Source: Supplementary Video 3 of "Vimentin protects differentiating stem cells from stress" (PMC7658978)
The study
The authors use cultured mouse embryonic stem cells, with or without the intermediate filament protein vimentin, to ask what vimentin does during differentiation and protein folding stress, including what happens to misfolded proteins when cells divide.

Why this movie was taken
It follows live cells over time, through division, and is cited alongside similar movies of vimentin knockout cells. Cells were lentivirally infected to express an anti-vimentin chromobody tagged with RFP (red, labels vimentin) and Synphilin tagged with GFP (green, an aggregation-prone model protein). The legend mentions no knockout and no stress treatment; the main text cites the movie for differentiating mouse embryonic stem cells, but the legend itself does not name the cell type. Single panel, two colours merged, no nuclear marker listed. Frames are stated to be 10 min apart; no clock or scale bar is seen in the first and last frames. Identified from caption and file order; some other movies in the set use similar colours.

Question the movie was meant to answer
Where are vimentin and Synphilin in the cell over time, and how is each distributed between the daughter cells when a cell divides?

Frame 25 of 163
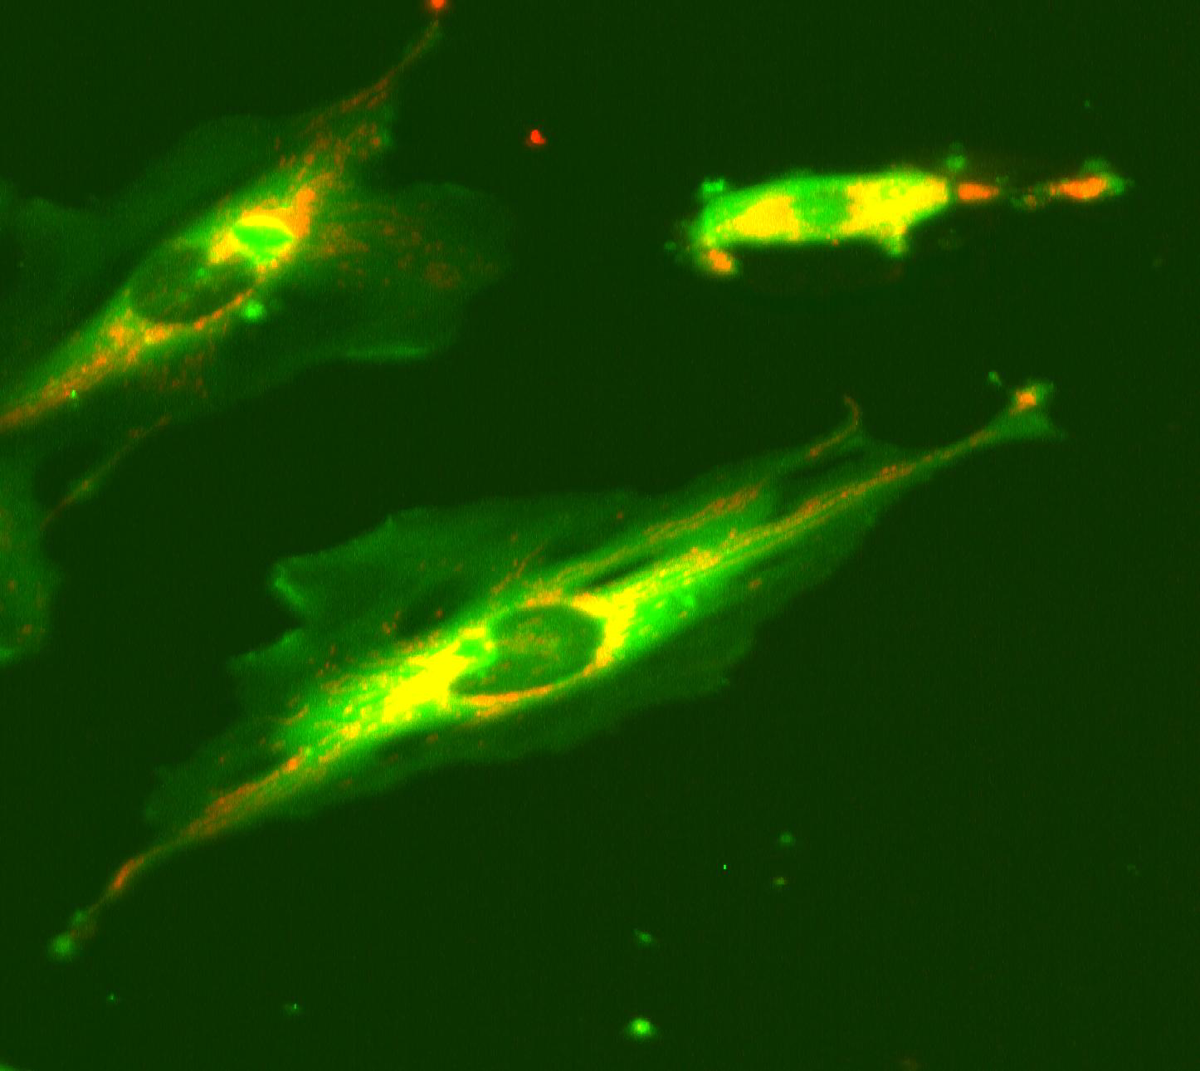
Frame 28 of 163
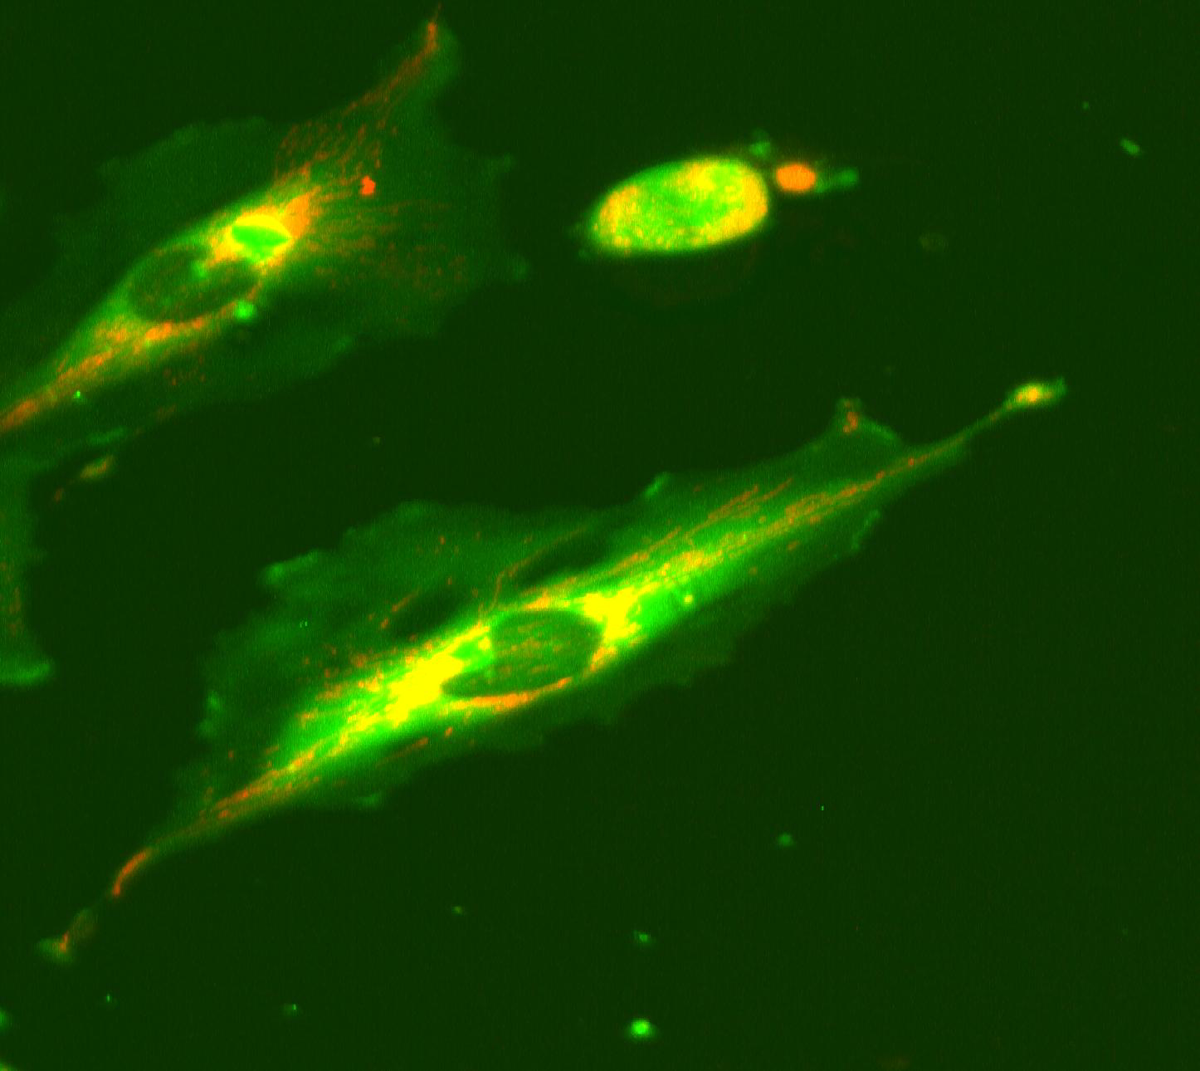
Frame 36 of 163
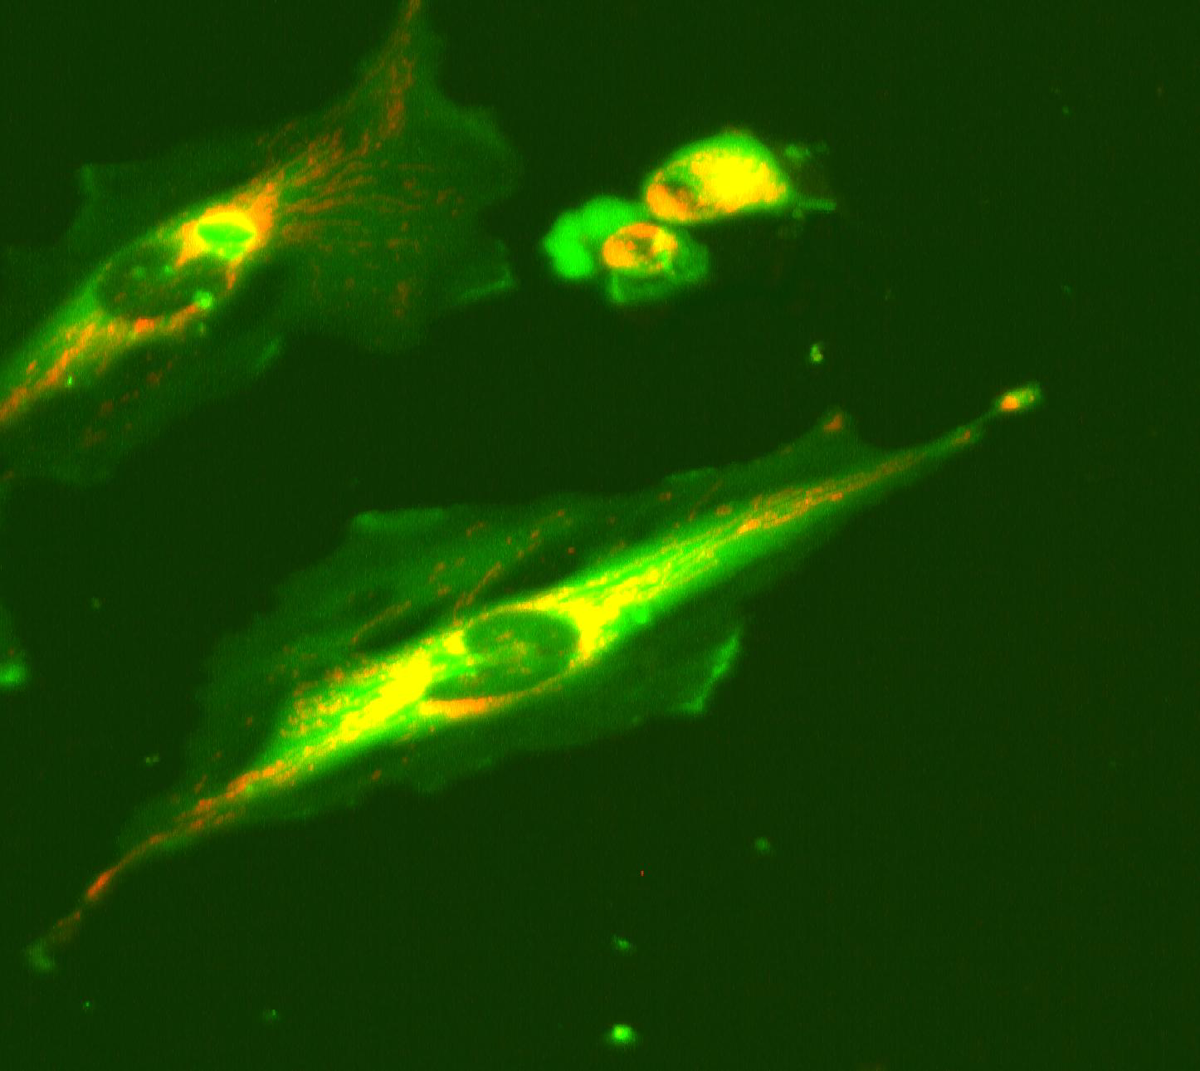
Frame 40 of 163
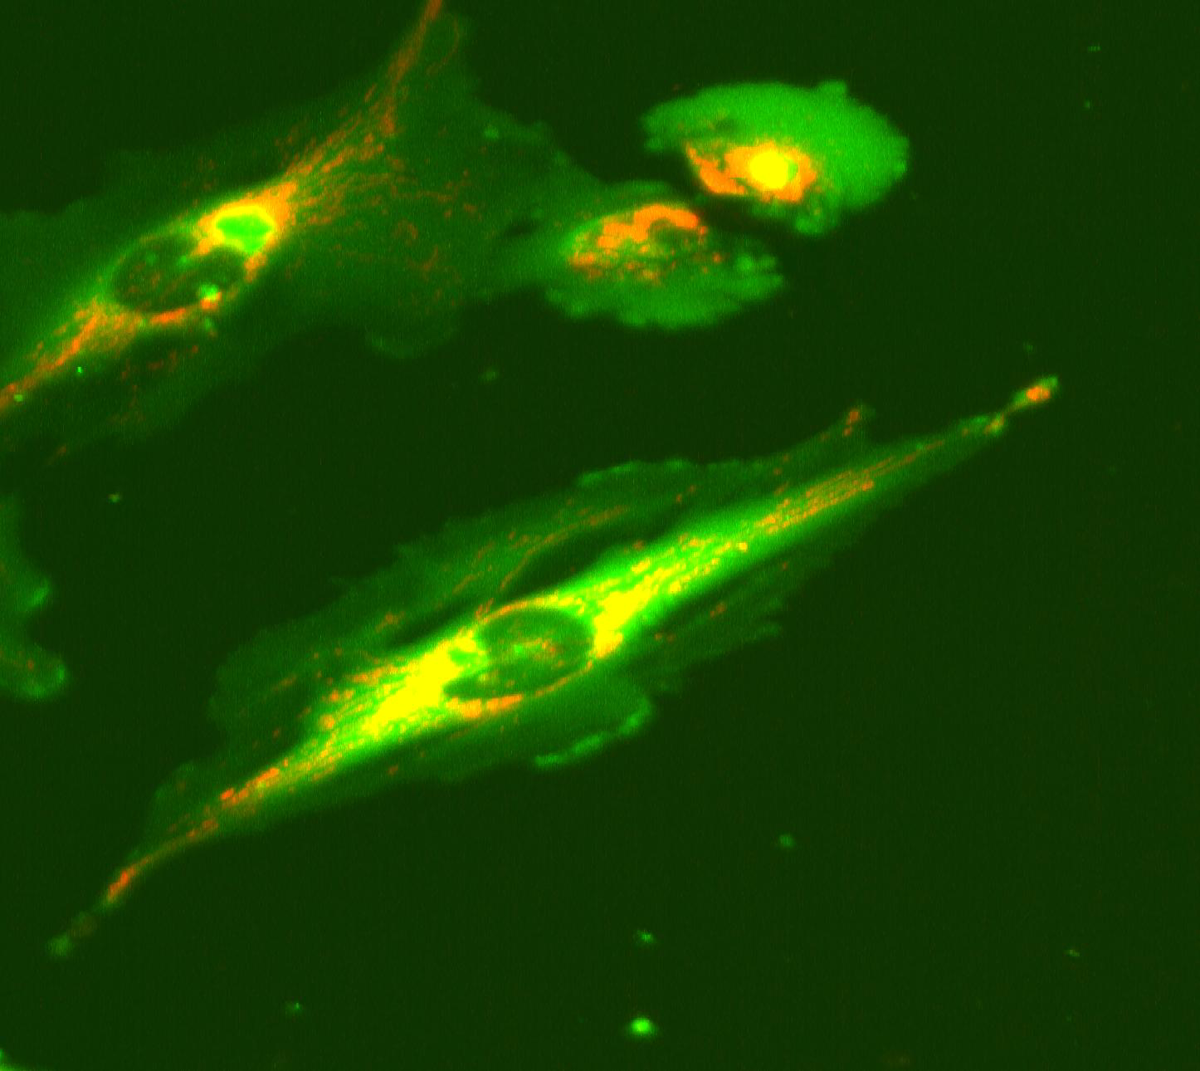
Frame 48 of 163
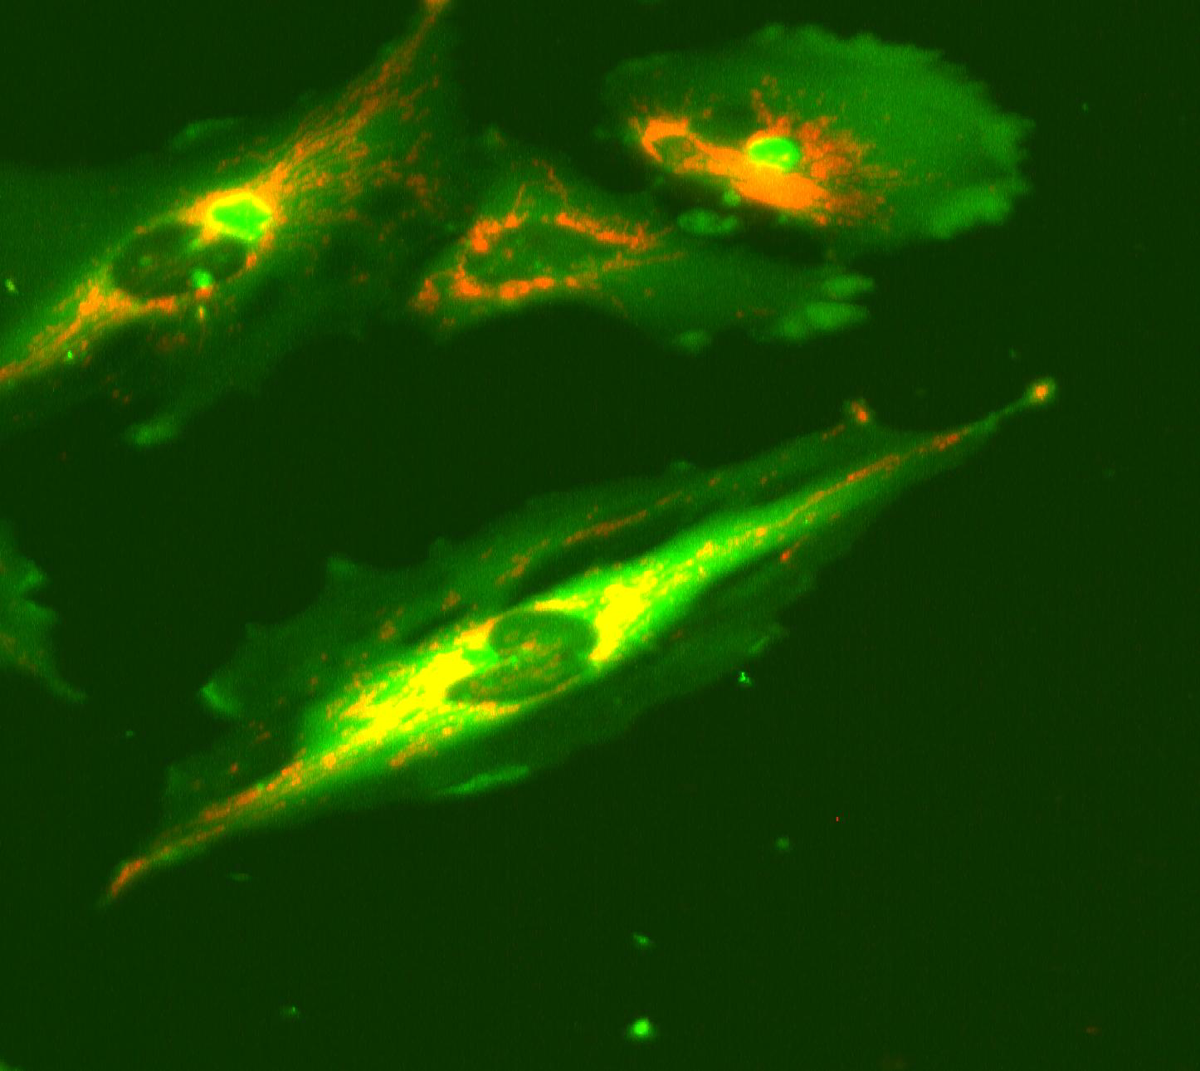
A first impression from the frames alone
The inclusion, most of the vimentin and the larger cell body all go to the same daughter. Seen: the parent enters rounding with one compact Synphilin inclusion. Afterwards one compact body is present only in the larger daughter, which also holds the denser vimentin mass. Known: in other cells an aggresome can stay with one spindle pole and pass to one daughter. Inference: the inclusion and part of the vimentin network are inherited as a physical unit. The larger volume of that daughter could explain part of the vimentin bias without any specific sorting. This is one division, and the inclusion is out of sight for about 30 min.

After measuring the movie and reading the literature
Larger daughter gets the clump and more vimentin
In the one division filmed here, a single clump of misfolded protein ends up in the larger daughter cell, which also has about twice the vimentin, an excess that its larger size may largely account for once both cells have spread.

What cannot be tested comes first: there is one division, no centrosome or DNA marker, no independent measure of cell volume, and a gap of about 30 minutes in which the inclusion is unresolved. Cause and mechanism are therefore open.

What is seen is clear. The parent carries one round Synphilin-GFP body beside its nucleus, ringed by vimentin. As the cell rounds, the body lies towards the right-hand end and stays visible to frame 30. In frames 31-33 the image plane seems to shift. From frame 34 a body is in the upper daughter, and a detector finds it in 126 of 126 frames from 38 to 163. Its area is 929-1258 pixels before and 825-1203 pixels in frames 40-100. The sister shows only short-lived bright patches. Intact inheritance is the simplest reading.

The vimentin part is less certain. After spreading (frames 42-58) the inclusion daughter has 1.8-2.1 times the vimentin signal, but also 1.7-2.0 times the diffuse green signal, so vimentin per diffuse green is 0.98-1.08 relative to its sister, or 0.87-1.17 with corrections for clipping and overlap. The bottom cell differs about twofold on the same ratio, so a difference could have been detected. Against this, in frames 34-37 the ratio favours the inclusion daughter by 1.2-1.7 times outside saturated pixels. The cells then differ in height and the sister has vimentin-free blebs, but real local enrichment around the inclusion is not excluded. Diffuse Synphilin is also an imperfect size measure, and green totals even reverse in frames 36-38.

Other movies help little. In one knockout division about four small aggregates go to each daughter, which chance alone could give. Vimentin looks unequal in one division of movie 1 without any inclusion. No opened movie repeats the full event.

The paper already reports it. This movie's legend says vimentin mediates asymmetric inheritance of the aggregates; Fig 2f,h show and plot it over 15 divisions, and Fig 4d,e,g,h extend it to neural precursors. Supplementary Fig 3a concerns aggregate attachment and size, not daughters. I found no normalisation to daughter size in the searched text. Passage of a vimentin-caged aggresome to one daughter was reported in 2006 (PMC1750924). What remains is a caution for this one division: its vimentin imbalance may largely reflect unequal daughters.

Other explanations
(1) Vimentin and inclusion inherited as one physical unit with sorting beyond size (the paper's claim): about 0.4 for the vimentin part. For: vimentin surrounds the inclusion; early excess 1.2-1.7; Fig 2h, 15 divisions. Against: equal ratio at frames 40-58; the early excess coincides with unequal height and vimentin-free blebs in the sister.
(2) Inclusion disperses and re-forms in one daughter: about 0.06. For: unresolved in 3 frames. Against: same size and back by frame 34.
(3) Second inclusion hidden out of focus in the sister: about 0.03. Against: no persistent body in 126 frames.
(4) Resorption of the vimentin-rich process on the inclusion side adds to that daughter's share: possible, untested; fragment seen at frames 26-30.
(5) Even knockout partition reflects aggregate number rather than lack of vimentin: plausible, untested; movie 4 has about 8 small bodies against 1 here.

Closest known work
Nearest opened: PMC7658978 (source): same movie and same joint-inheritance claim; daughter size not found there. 
PMC1750924 (opened): aggresomes with vimentin cages pass to only one daughter in O23 and HEK293 cells; differs in protein (polyglutamine) and no live vimentin label. 
PMC4783030 (searched passages opened): unequal GFAP between glioma daughters; a different filament. 
Ogrodnik et al. 2014 PNAS (not opened, cited): by title, JUNQ inclusions inherited asymmetrically through asymmetric partitioning of vimentin, the direct precedent. 
PMC6744490 (abstract only): vimentin moves to the cortex in mitosis. 
Left as new: only the size-normalised comparison in this one division.

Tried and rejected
Watershed cut off the lower daughter at x=480 in frames 42-46; replaced by hand-drawn polygons. Footprint rejected as a size measure because the sisters flatten at different times. First early vimentin/green estimate (1.4-2.9) replaced by a matched-pixel one (1.19-1.72). Checked clipping, neighbour overlap and crosstalk: filament-poor periphery has red 5-8 against green 54-71. Nuclear area abandoned. Background in an empty area is stable at 49.5-51.6 and no sampled frame repeats the one before.

